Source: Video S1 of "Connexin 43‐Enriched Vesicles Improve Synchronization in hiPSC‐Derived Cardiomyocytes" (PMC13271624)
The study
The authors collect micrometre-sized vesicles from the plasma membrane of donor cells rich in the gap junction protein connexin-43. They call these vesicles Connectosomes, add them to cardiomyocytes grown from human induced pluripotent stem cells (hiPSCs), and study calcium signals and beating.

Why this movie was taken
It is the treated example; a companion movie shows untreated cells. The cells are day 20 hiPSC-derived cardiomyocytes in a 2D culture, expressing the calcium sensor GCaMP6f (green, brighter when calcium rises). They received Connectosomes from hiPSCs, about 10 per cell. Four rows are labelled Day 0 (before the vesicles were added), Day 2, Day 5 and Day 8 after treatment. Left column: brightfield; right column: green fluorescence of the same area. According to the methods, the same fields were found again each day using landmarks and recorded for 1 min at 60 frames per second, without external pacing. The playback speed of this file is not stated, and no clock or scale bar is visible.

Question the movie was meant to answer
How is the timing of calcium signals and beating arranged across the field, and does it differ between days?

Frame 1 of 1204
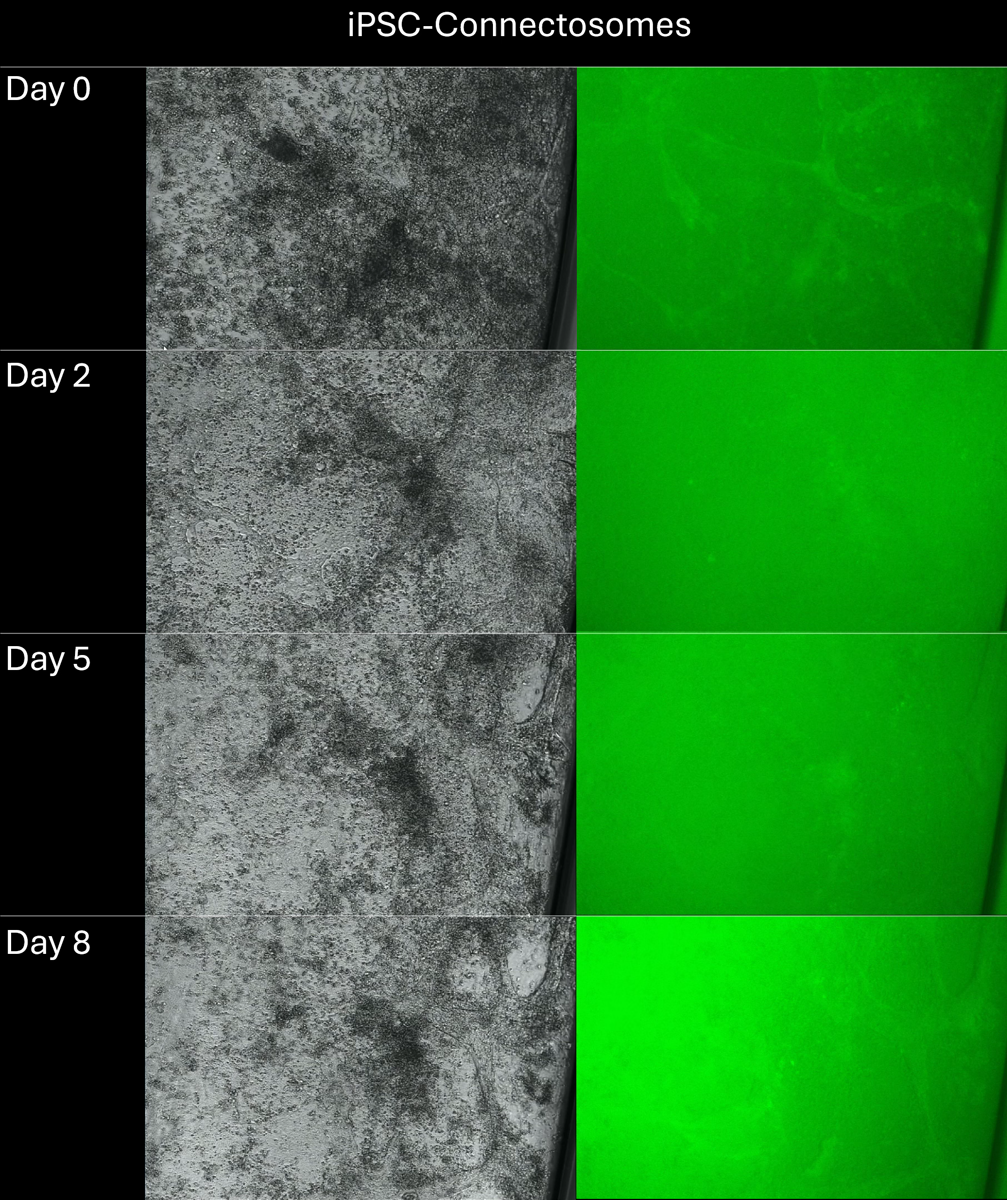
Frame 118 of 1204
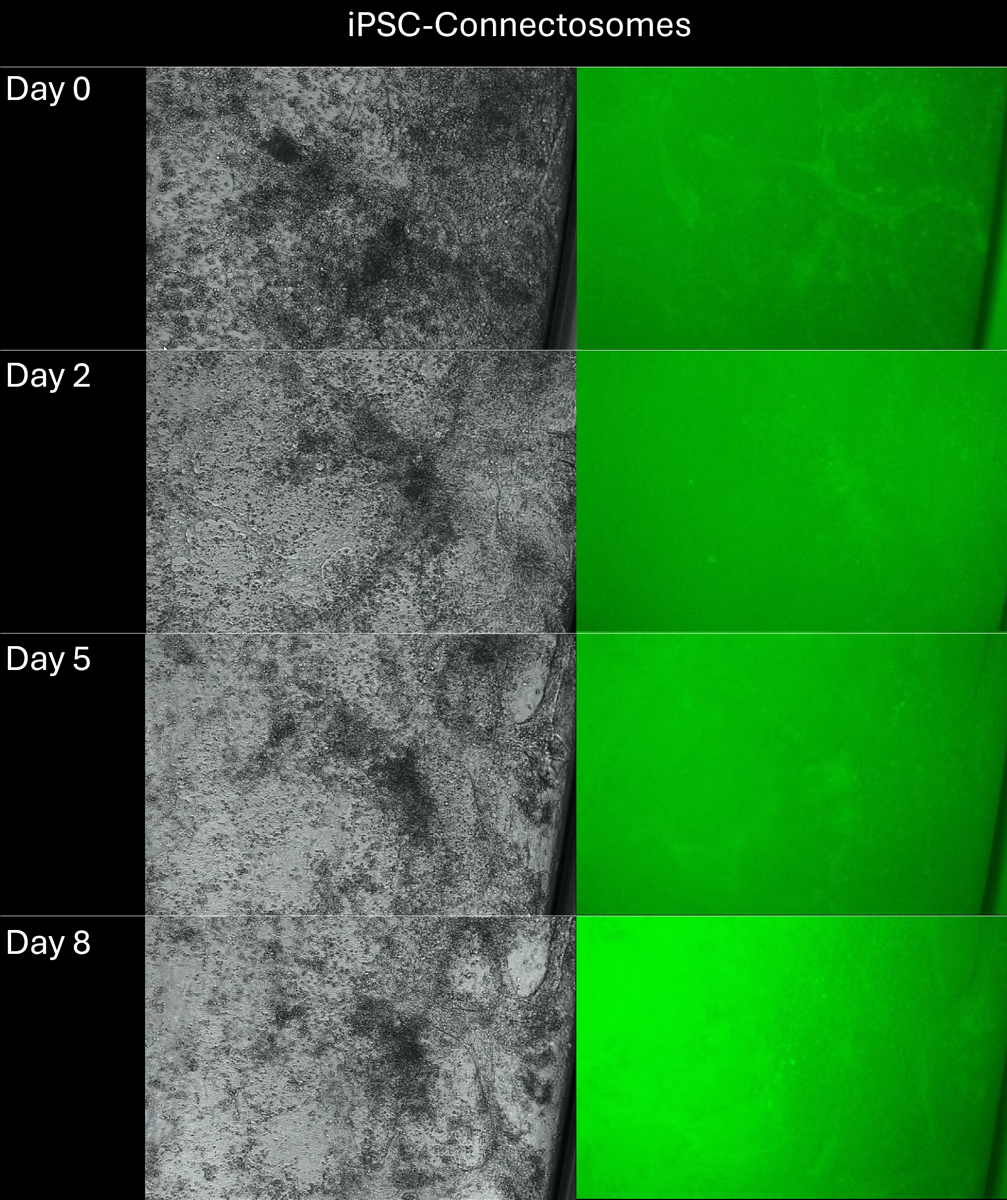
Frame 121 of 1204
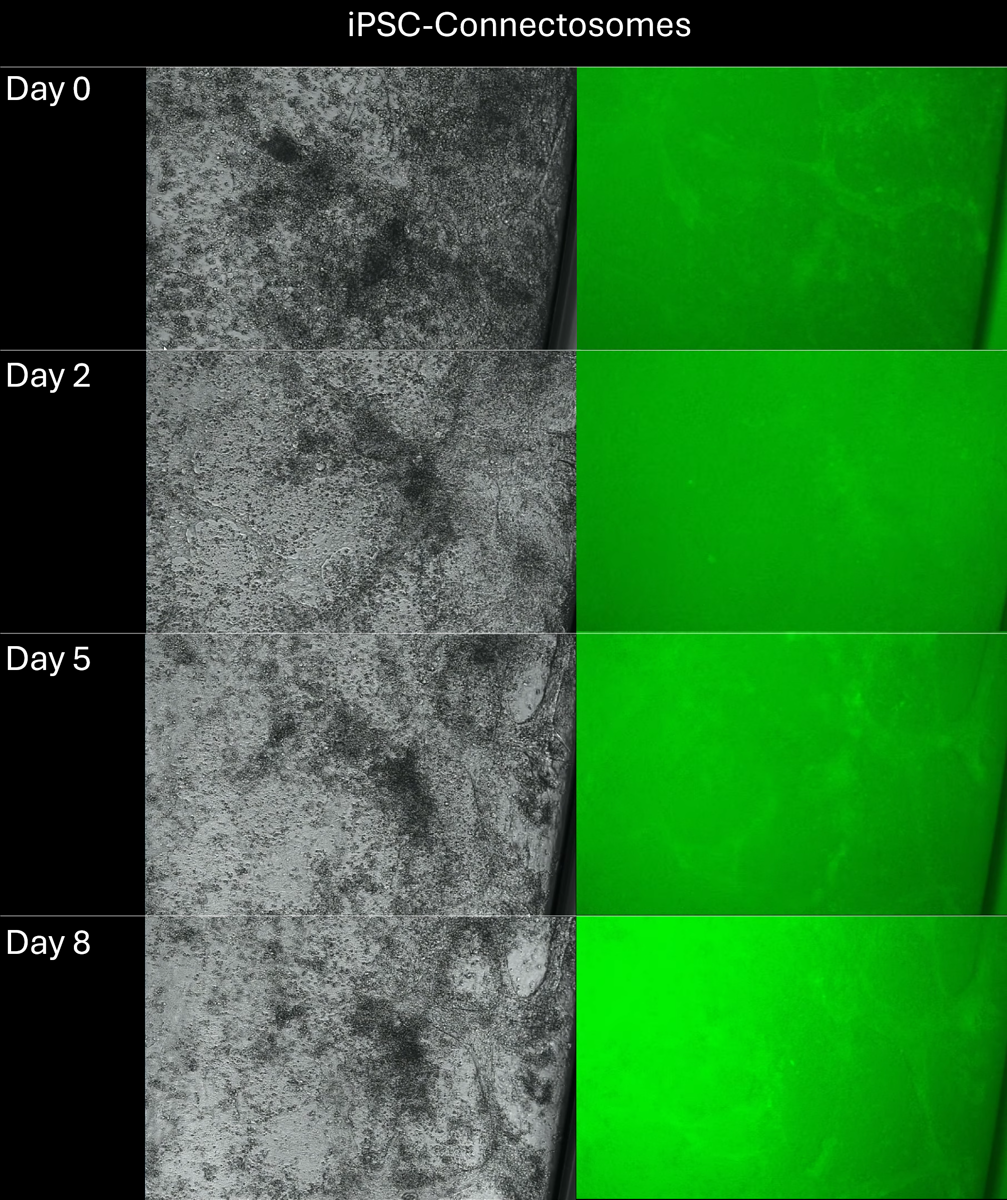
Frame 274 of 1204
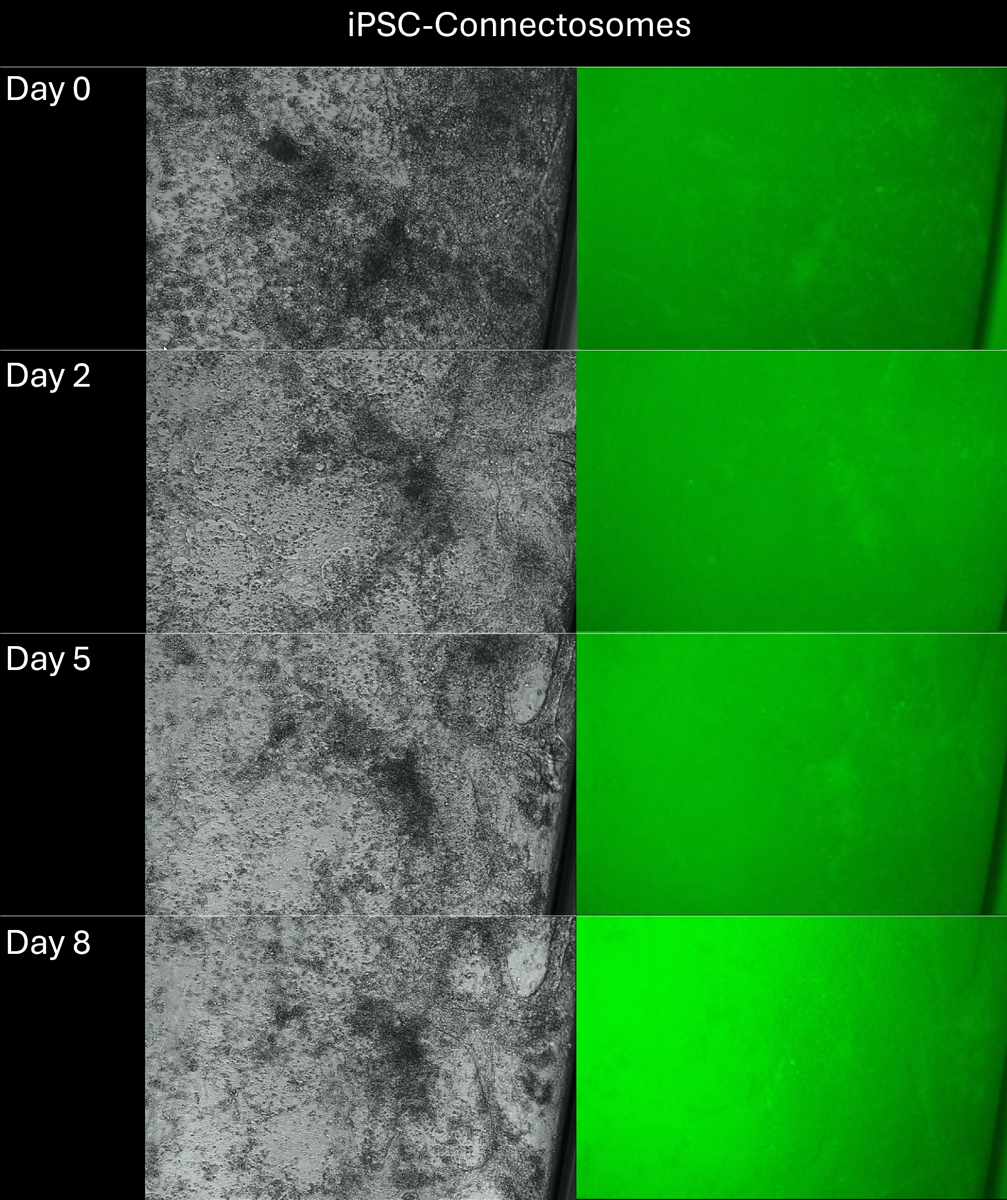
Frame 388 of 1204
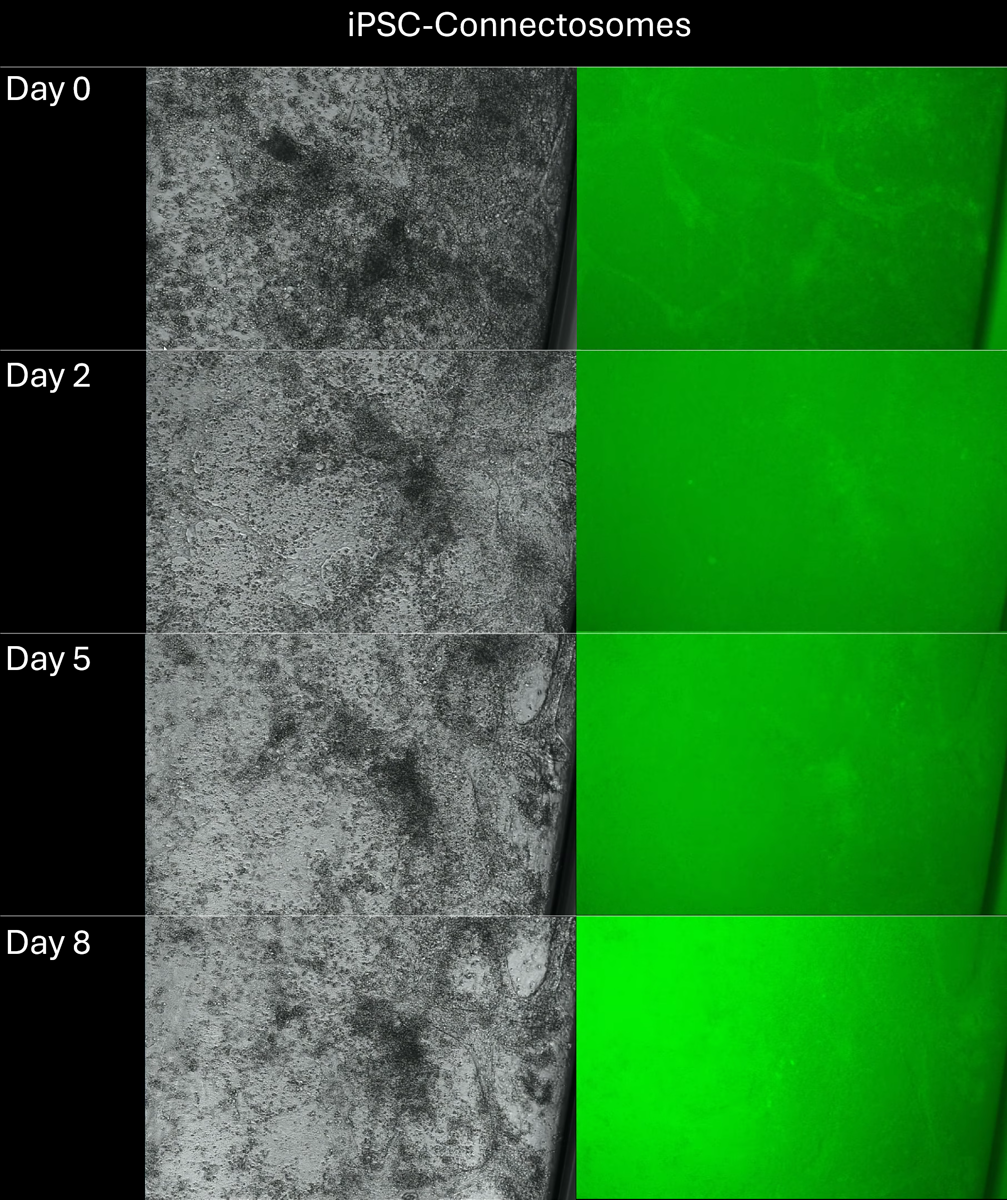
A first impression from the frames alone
Before treatment, two parts of one field are locked 2:1, not beating independently. Frames: the inner arc fires 24 times and the edge network 12. The network always follows every second arc impulse, by 6 to 12 frames, with no drift over the whole recording. Inference: independent pacemakers would drift in phase, so the regions are probably already connected before any Connectosome was added, through a path that fails every other time. This makes the untreated baseline partial conduction, not absence of coupling. A common source outside the field is not excluded.

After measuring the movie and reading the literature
Untreated heart-cell strands already share a locked rhythm
In one untreated field, one strand of heart cells beats exactly twice for every beat of its neighbouring network (12 of 12 network beats), at a near-constant delay, so the two are probably linked or driven by one source, although the link itself is not visible and was not tested.

Heart tissue that receives impulses faster than it can carry them often answers every second one. The question was whether two parts of an untreated stem cell cardiomyocyte field do this. The decisive tests (voltage map, pacing, cutting the path) cannot be run on this file, so the linkage is inferred.

The observation holds in the one field where it was made. On Day 0 the lower-left arc fires 24 times. The network rises at 12 of 12 alternate arc beats and 0 of 12 of the others. The lag grows from about 3 frames at the upper left to 9 at the far right and shows no significant drift. A free-running network would look this locked in 0.06 to 0.7% of trials, depending on the allowed period. The calcium recording is not spliced. Interval covariation is weak, and a drift test did not discriminate, so independence is unlikely but not excluded.

The proposed path is less secure. Both strands are entered from the left edge, and the network tip facing the arc fires late. I favour a shared source, or a junction, outside the field. Why every second impulse fails is open. Network transients last nearly one arc period, but calcium at the entry edge has fallen to 0.22 of peak when the failed impulse comes. Block in the unseen path, or entrainment of a slow pacemaker, remains possible.

The untreated companion movie partly agrees. On Day 5 two regions fit 2:1 and 3:2 of a hidden clock of about 53.5 frames, a match found afterwards that chance gives in 2.4% of draws. On Day 8 two regions are 1:1 with a 42-48 frame delay in 6 of 6 beats. Days 0 and 2 show no resolved ratio.

After treatment arc and network beat together: 9 of 10 beats on Day 5 and 8 of 8 on Day 8; Day 2 has only two beats. But the arc interval has doubled by Day 5, from 49 to 109 frames, while the network's went from 98 to 110. A slower driver can by itself remove 2:1 block, so one field cannot tell this from stronger coupling.

The paper does not describe locking. It scores peak spread over five peaks, shows no Day 0 trace in Fig. 5, and models the untreated state as zero conductance. Every-second-wave transmission through immature contacts is published (PMC12787915). This is a new instance of a familiar phenomenon, useful as a caution about the baseline.

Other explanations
1. Direct conduction from arc to network inside the field. For: arc leads by 3-9 frames. Against: the network tip facing the arc fires after its upper left, and no active bridge is resolved. About 20%, including off-field paths that start in the arc.
2. Independent pacemakers near 2:1. For: one field, 12 cycles, clock-like rhythms, weak interval covariation (r = 0.39-0.53, n = 11), and a random-walk drift test that does not discriminate (P = 0.29). Against: p = 0.0006-0.007. About 10%.
3. Entrainment of a slow network pacemaker by the faster rhythm. This still needs coupling. For: calcium at the entry edge has mostly recovered when the failed beat arrives (0.22 of peak). Against: no independent network beat in 1204 frames, orderly wave. About 25%.
4. Mechanical pull or a shared medium signal: not testable here. About 3%.
5. Artefact (splice, held frames, light bleed): cannot produce 12 of 12 and 0 of 12 with a moving front. Below 2%.

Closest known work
PMC12787915 (opened, passages), the nearest: every second wave passes from a paced monolayer to a cardiomyocyte on a fibre, with delay, read as incomplete coupling. Same: every-second-wave transmission and its reading. Different: external pacing, single seeded cells, 20 of 42 waves. Left as new: a stable spontaneous 2:1 pair inside one untreated hiPSC-CM field that served as a baseline.
PMC12900431 (opened, passages): phase resetting of hiPSC-CM spheroids, with 2:1, 3:1 and higher locking in models. Same: whole-number locking. Different: optogenetic stimuli and models.
PMC8920264 (opened, passages): pacemaker shifts in 2D stem cell cardiomyocyte cultures; no locking ratio in the passages read.
PMC10920281 and PMC13382989 (opened, passages): conduction block in general.
2:1 and Wenckebach conduction are textbook cardiac electrophysiology (established knowledge).

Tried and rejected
Interval covariation between arc and network was weak (r = 0.39-0.53, n = 11). A random-walk drift test did not discriminate (P = 0.29). Neither is used as proof. The arc's longer, brighter conducted beats were not claimed as alternans, because network light blurs into the arc ROI. A hidden clock for control Days 0 and 2 gave only partial phase concentration, with few beats. Simple refractoriness of the network's entry edge was weakened by a check (0.22 of peak). Threshold counts in weak ROIs (13, 18, 26, 27; a check, and 15 or 18 on Day 5) were replaced by beat-triggered steps for the arc and network. The reader's in-field link from arc to network was rejected as the leading path.

